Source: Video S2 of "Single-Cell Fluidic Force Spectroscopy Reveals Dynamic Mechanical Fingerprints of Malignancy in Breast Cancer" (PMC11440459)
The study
The authors use MDA-MB-231 human breast cancer cells with normal, lowered or raised levels of the gap junction protein connexin 43 (Cx43), and measure adhesion and mechanics of cells standing alone or within a cluster.

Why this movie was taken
It shows one force spectroscopy measurement on an individual shCx43 cell (Cx43 lowered by shRNA), meaning a target cell with no touching neighbours. It is a single bright-field view of living cells on a plastic culture plate at 37 °C, about 24 h after seeding; no fluorescent marker is shown. The instrument is a FluidFM, with a hollow rectangular cantilever that has an 8 µm aperture. By protocol the cantilever approaches the cell at 1 µm/s, pauses 5 s on contact while suction (−600 to −800 mbar) is applied, then retracts, with the retraction distance set at 50 µm. No clock or scale bar is visible in the supplied frames, and the frame interval is not stated.

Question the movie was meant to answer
What happens to an isolated shCx43 cell, and to its contact with the substrate, during the cantilever's approach, suction and retraction?

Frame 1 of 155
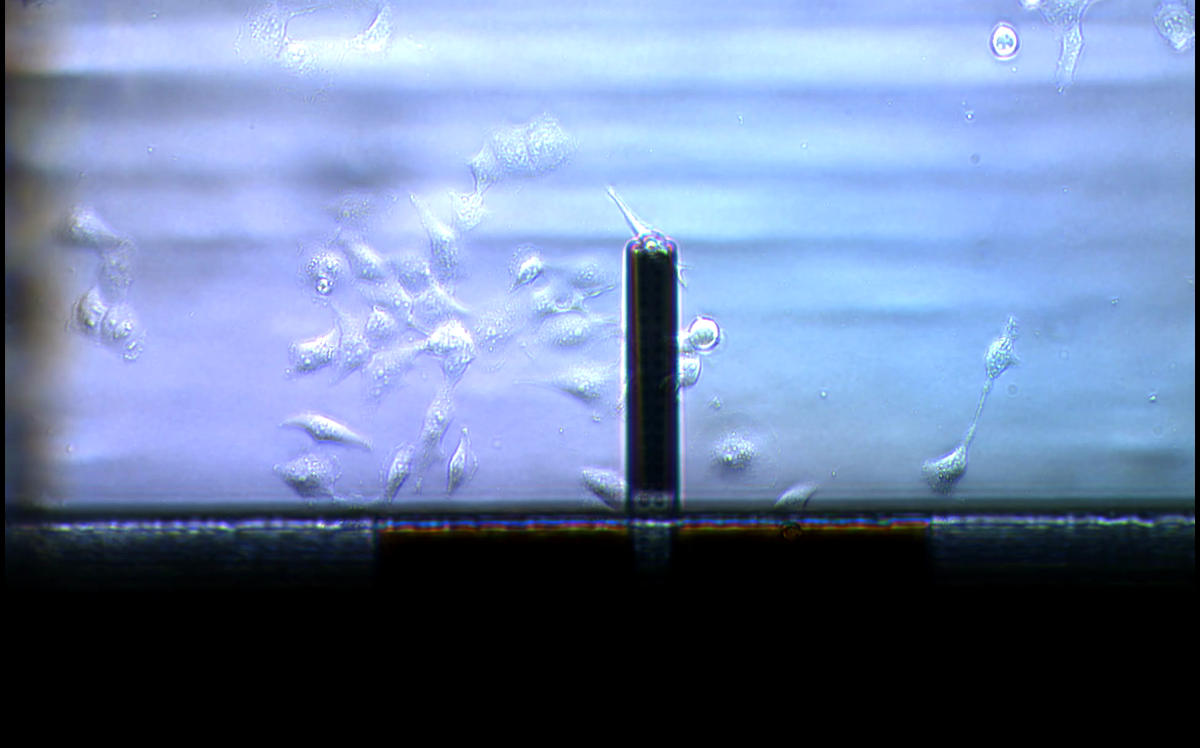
The target is a single MDA-MB-231 cell, a mesenchymal-like breast cancer cell, held to the plastic by integrins that grip adsorbed matrix proteins and connect through adhesion complexes to contractile actin. It is still spread: a long, tapering process reaches out past the cantilever tip, and a second, thinner process with fine side branches emerges on the lever's opposite flank. The body between them lies at the aperture, where the opaque lever blocks the light. That bipolar shape implies adhesion at both ends as well as under the body, so detachment may have to break contacts in several places.

Cx43 normally docks with connexins on a neighbour to form gap junctions, and its cytoplasmic tail binds ZO-1, drebrin and tubulin in other work (PMC4900556). This cell touches no visible neighbour, so suction and retraction should test mainly its hold on the substrate, along with the stiffness of its membrane and cortex. In an earlier study neither parental nor shCx43 MDA-MB-231 cells showed dye transfer through gap junctions (PMC6521103), so any effect of lowering Cx43 here probably does not depend on coupling. The knockdown itself cannot be seen.

Nearby cells show the population's range: spread, granular cells grouped loosely, spindle-shaped cells, and a few bright, round ones that are either dividing or weakly attached. A single projected view cannot tell whether the aperture is already holding the target.

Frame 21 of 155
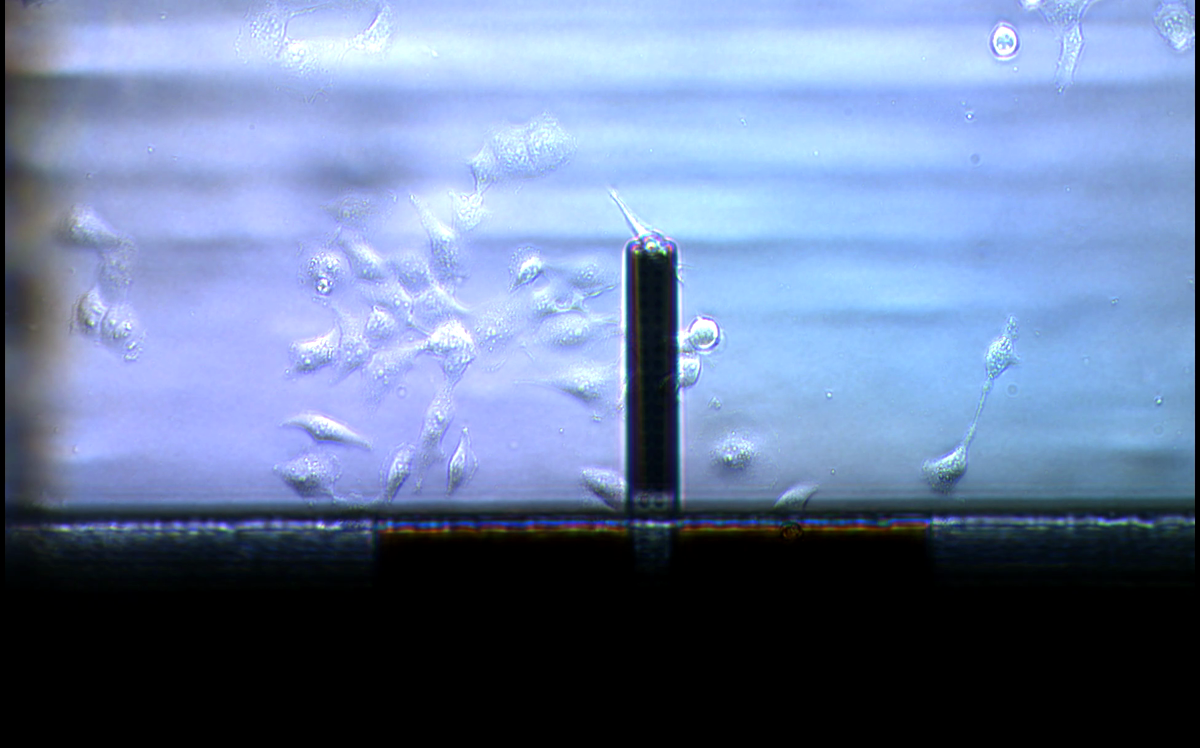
The target cell is already being drawn up from the plastic, and its long process is shortening slowly. The probe drifts steadily throughout, in the sense that accompanies retraction in the companion WT and Cx43D recordings, so approach and first contact probably came before the first frame. Over the same interval the far end of the process creeps toward the body, taking roughly a fifteenth off its visible length, while its angle hardly changes.

If the tip adhesions held firm while the body rose, the tip should stay put and the process should stretch. Inward creep suggests instead that the outermost integrin contacts are slipping or peeling, with tension from the pull and from actomyosin drawing the tip back. A process tilting off the plastic would also look shorter in projection. The thinner process on the lever's flank draws in slightly too, so the cell seems to be gathered toward the aperture from both ends.

The neighbouring cells, including the loosely attached round ones beside the lever, stay in place, so the creep is not stage drift and the pull is confined to the target.

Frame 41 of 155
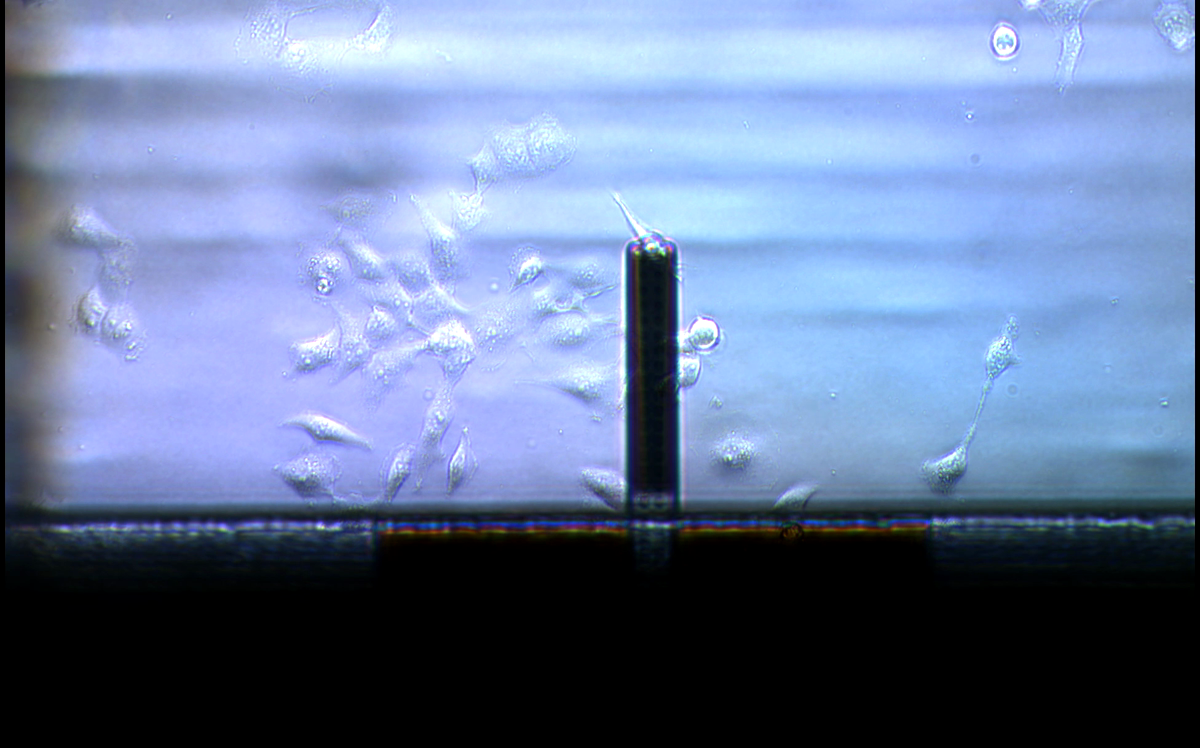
The target cell keeps yielding to the pull. The probe goes on rising at the same steady rate, and the far end of the process continues to creep toward the body, losing about another fifteenth of the visible length, while neighbouring cells stay in place.

The creep has no distinct onset in this interval and keeps nearly the same pace, which fits continuous peeling or slipping of the outermost integrin contacts as the body is lifted. The tension may come from the lift, from actomyosin, or from both. Tilting of the process off the plastic would also shorten it in projection, and the two cannot be separated here.

The thin process on the lever's flank also pulls in, so that only its end and faint side branches still show beside the lever. Both ends of the cell are thus converging on the aperture, as expected if suction holds the body and retraction carries it away from the substrate. The adjacent round cells do not follow, so the pull stays confined to the target.

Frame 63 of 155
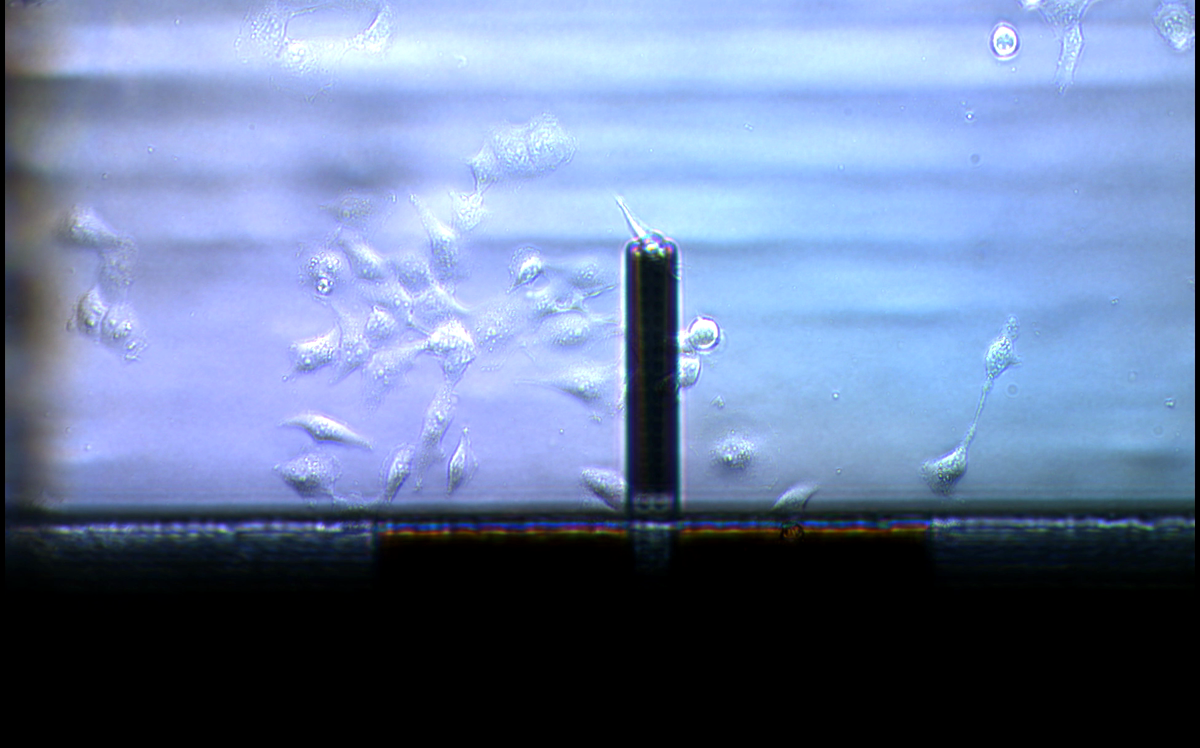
The target cell's process keeps shortening toward its body as the probe continues its steady rise. Its far end moves inward by roughly another tenth of the visible length, while the process stays straight and tapered and surrounding cells hold position.

The change is gradual, with no sudden recoil. If the end is really sliding in, the integrin contacts there are probably slipping or releasing a few at a time, with load passing to those nearer the body. A taut process whose last anchor broke would be expected to snap back. The process may instead be tilting as the body is lifted, which would also shorten it in projection.

The probe's steady drift and softening outline match retraction in the companion recordings, so this is more likely a lift than suction at a fixed height. The thin process on the lever's flank is now almost drawn in to the lever's edge and its side branches fade, which supports peeling at both ends. The neighbouring round cells remain undisturbed.

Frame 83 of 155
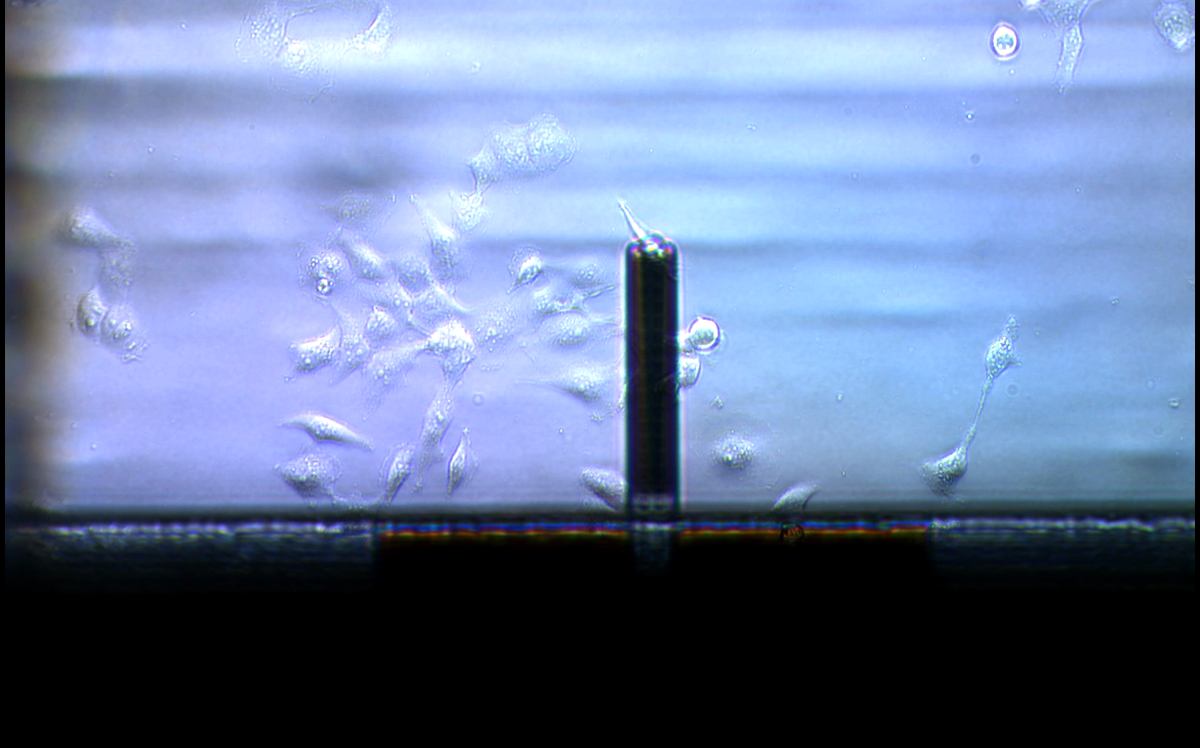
The target cell is still yielding, but more slowly for the same rise of the probe. The end of the long process moves inward by about a twentieth of its visible length, a small but resolvable step, while the process stays straight and tapered and the neighbours hold position.

The probe has not slowed, so the cell's response is changing. Either the remaining contacts along the process hold better, or much of the process is already off the plastic and further lifting changes its projected length less. Integrin bonds under force probably break and partly re-form in the first case; the second needs no contact at the tip at all.

The thin process on the lever's flank no longer reaches beyond the lever and shows as a faint line running to the body at the aperture. That end of the cell has therefore probably lost most of its contact. The body stays at the lever tip without visible rounding, and the round cells beside the lever stay put, so the pull remains confined to the target.

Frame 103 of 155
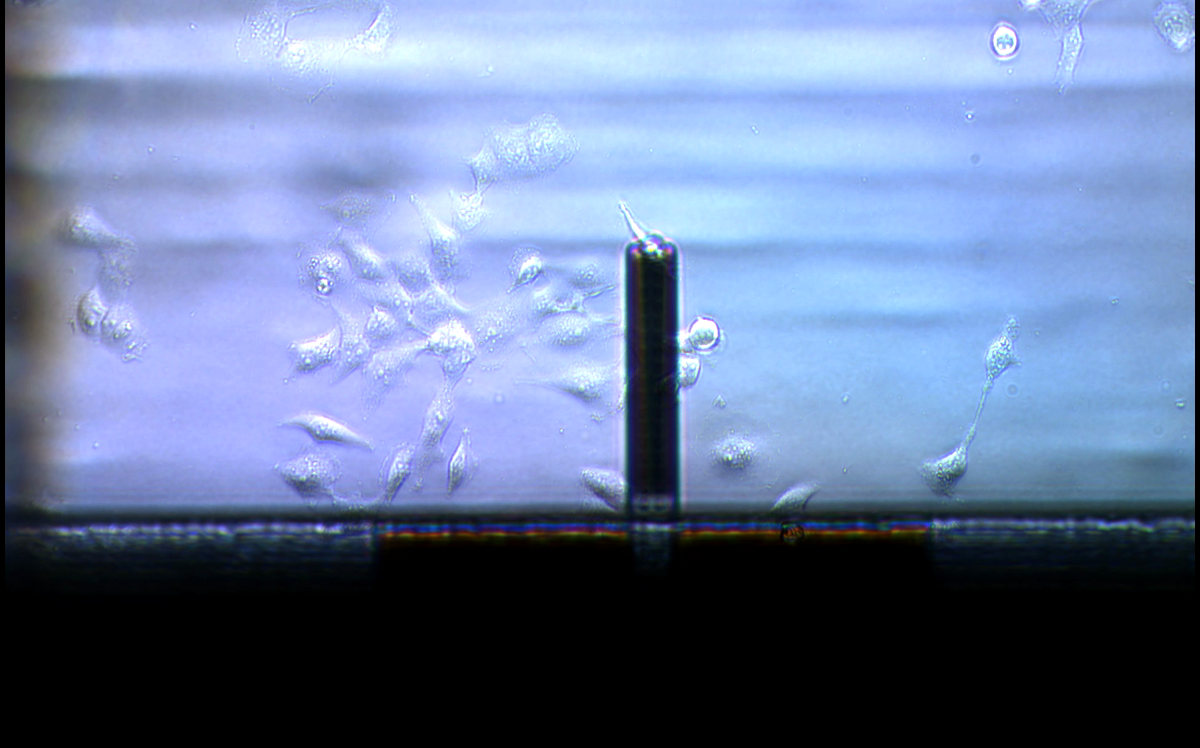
The target cell's process has nearly stopped shortening as retraction comes to an end. The probe rises for most of the interval and then halts, and the far end of the process moves inward only slightly, by about a twenty-fifth of its visible length. The neighbours have not moved.

The slowing began before the probe halted, so part of it belongs to the cell. Its remaining contacts may resist better, or the process may already hang nearly free, stiff enough to keep its shape. Its straightness does not prove attachment. Some grip could well persist: in HeLa cells pulled by a similar probe, the force returned to zero while small adhesion sites still tugged on the substrate (PMC10103301).

The body remains at the lever tip without visible rounding, as expected if suction still holds it. Whether anything still joins it to the plastic cannot be read while both plate and probe are still.

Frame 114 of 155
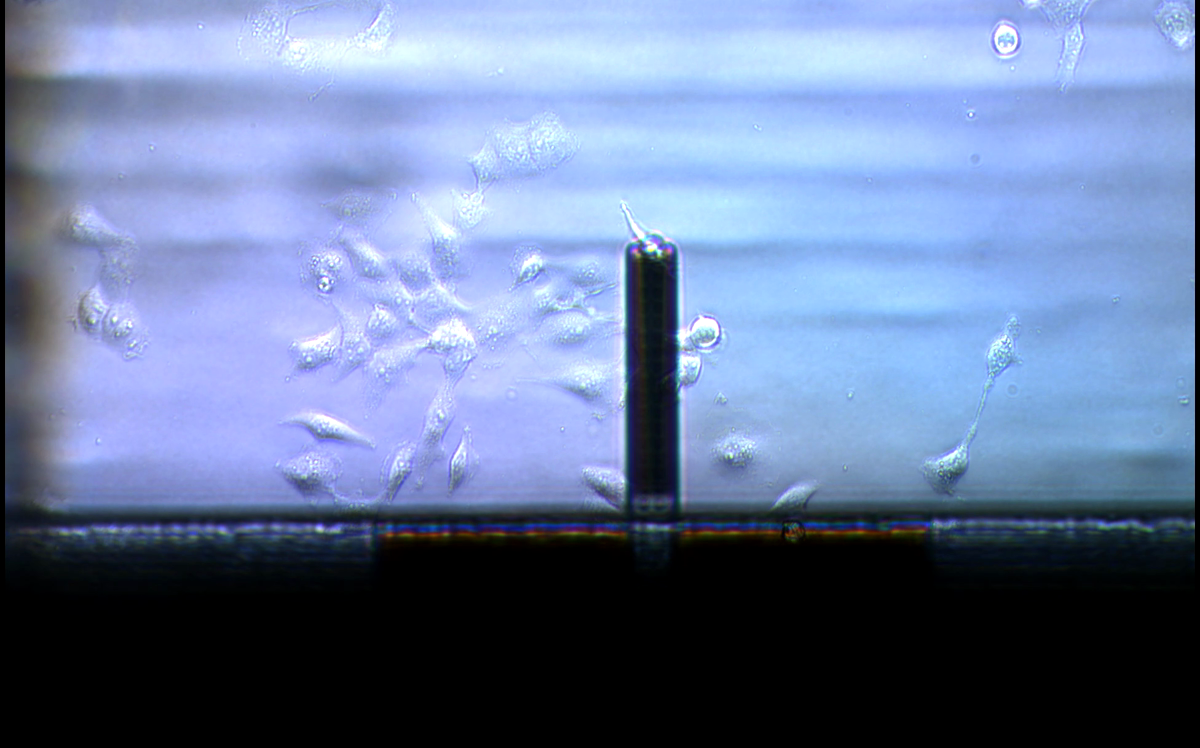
The target cell holds its new, shorter shape because nothing is pulling it further: the probe stays at its raised position and the process keeps its length, angle and taper. Neighbouring cells, including the round ones beside the lever, also stay in place until the last frame, when the plate just begins to shift.

The coincidence of a still probe and a still process supports the view that lifting drove the shortening, rather than the cell's own contraction, which should have continued after the probe stopped. A steady outline fits a cell whose remaining integrin contacts balance the load, and it fits equally well a process free at its end and held out by its own cytoskeleton.

The process stays recognisable, but in the companion recordings the probe and cell remain recognisable through the whole retraction, so this says little about how far the cell has been lifted. Rupture, recoil and rounding of the body are all absent.

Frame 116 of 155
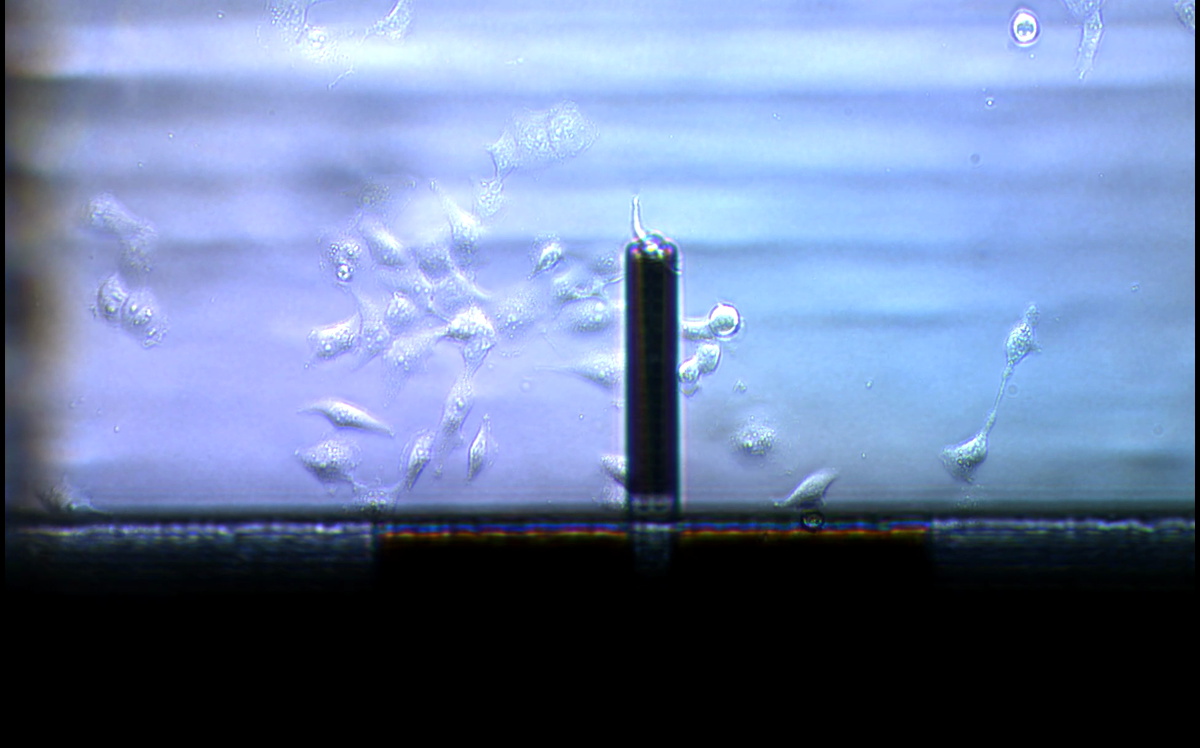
The target cell's body is now held by the cantilever rather than the plastic. The plate has begun to slide, mostly sideways, carrying every neighbouring cell with it, while the target's body stays at the lever tip. Suction has therefore probably sealed its membrane and cortex onto the aperture, and the adhesions under the body have either released or are being sheared. A sideways movement after retraction is a usual check for complete detachment in this method (PMC12996985).

The processes behave differently. The far end of the long one swings with the plate, covering about two thirds of its distance, and the process bends near its base to stand nearly in line with the lever. The thin one on the lever's flank also shifts the plate's way, so that its end shows again at the lever's edge. A few integrin contacts or thin membrane tethers may still link both ends to the substrate, slipping or stretching as they are dragged. Medium moving with the plate could also swing free processes.

The shift exposes more of the neighbouring round cells, which travel with the plate and so were not captured.

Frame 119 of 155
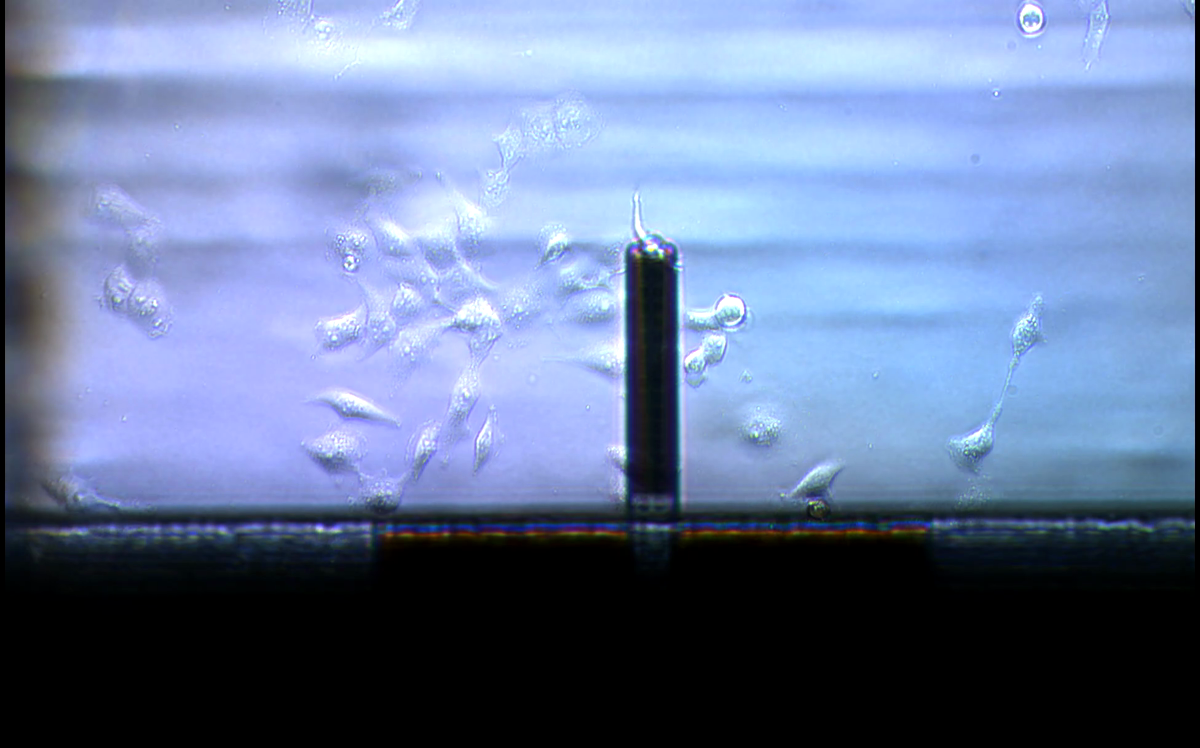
The target cell stays with the cantilever as the plate keeps sliding, so its body has almost certainly lost most of its hold on the plastic. Every neighbour travels together diagonally, partly along the long process's outward direction and partly across it, and even the weakly attached round cells keep pace. The target's body does not follow, which strengthens the reading that suction holds its membrane and cortex at the aperture.

The process now lags the plate clearly: its tip moves outward by a little over a third of the neighbours' travel in that direction and barely sideways, so the process lengthens slightly. A firmly anchored tip would have followed the plate fully. A residual link therefore survives only as a weak one, probably a few slipping contacts or a thin, unresolved membrane tether stretching the compliant process. Drag from the moving medium could do the same to a free process. The thin process on the lever's flank is also shifted slightly the plate's way, so the same weak coupling, or the same flow, acts at both ends.

No recoil or rounding marks a final break.

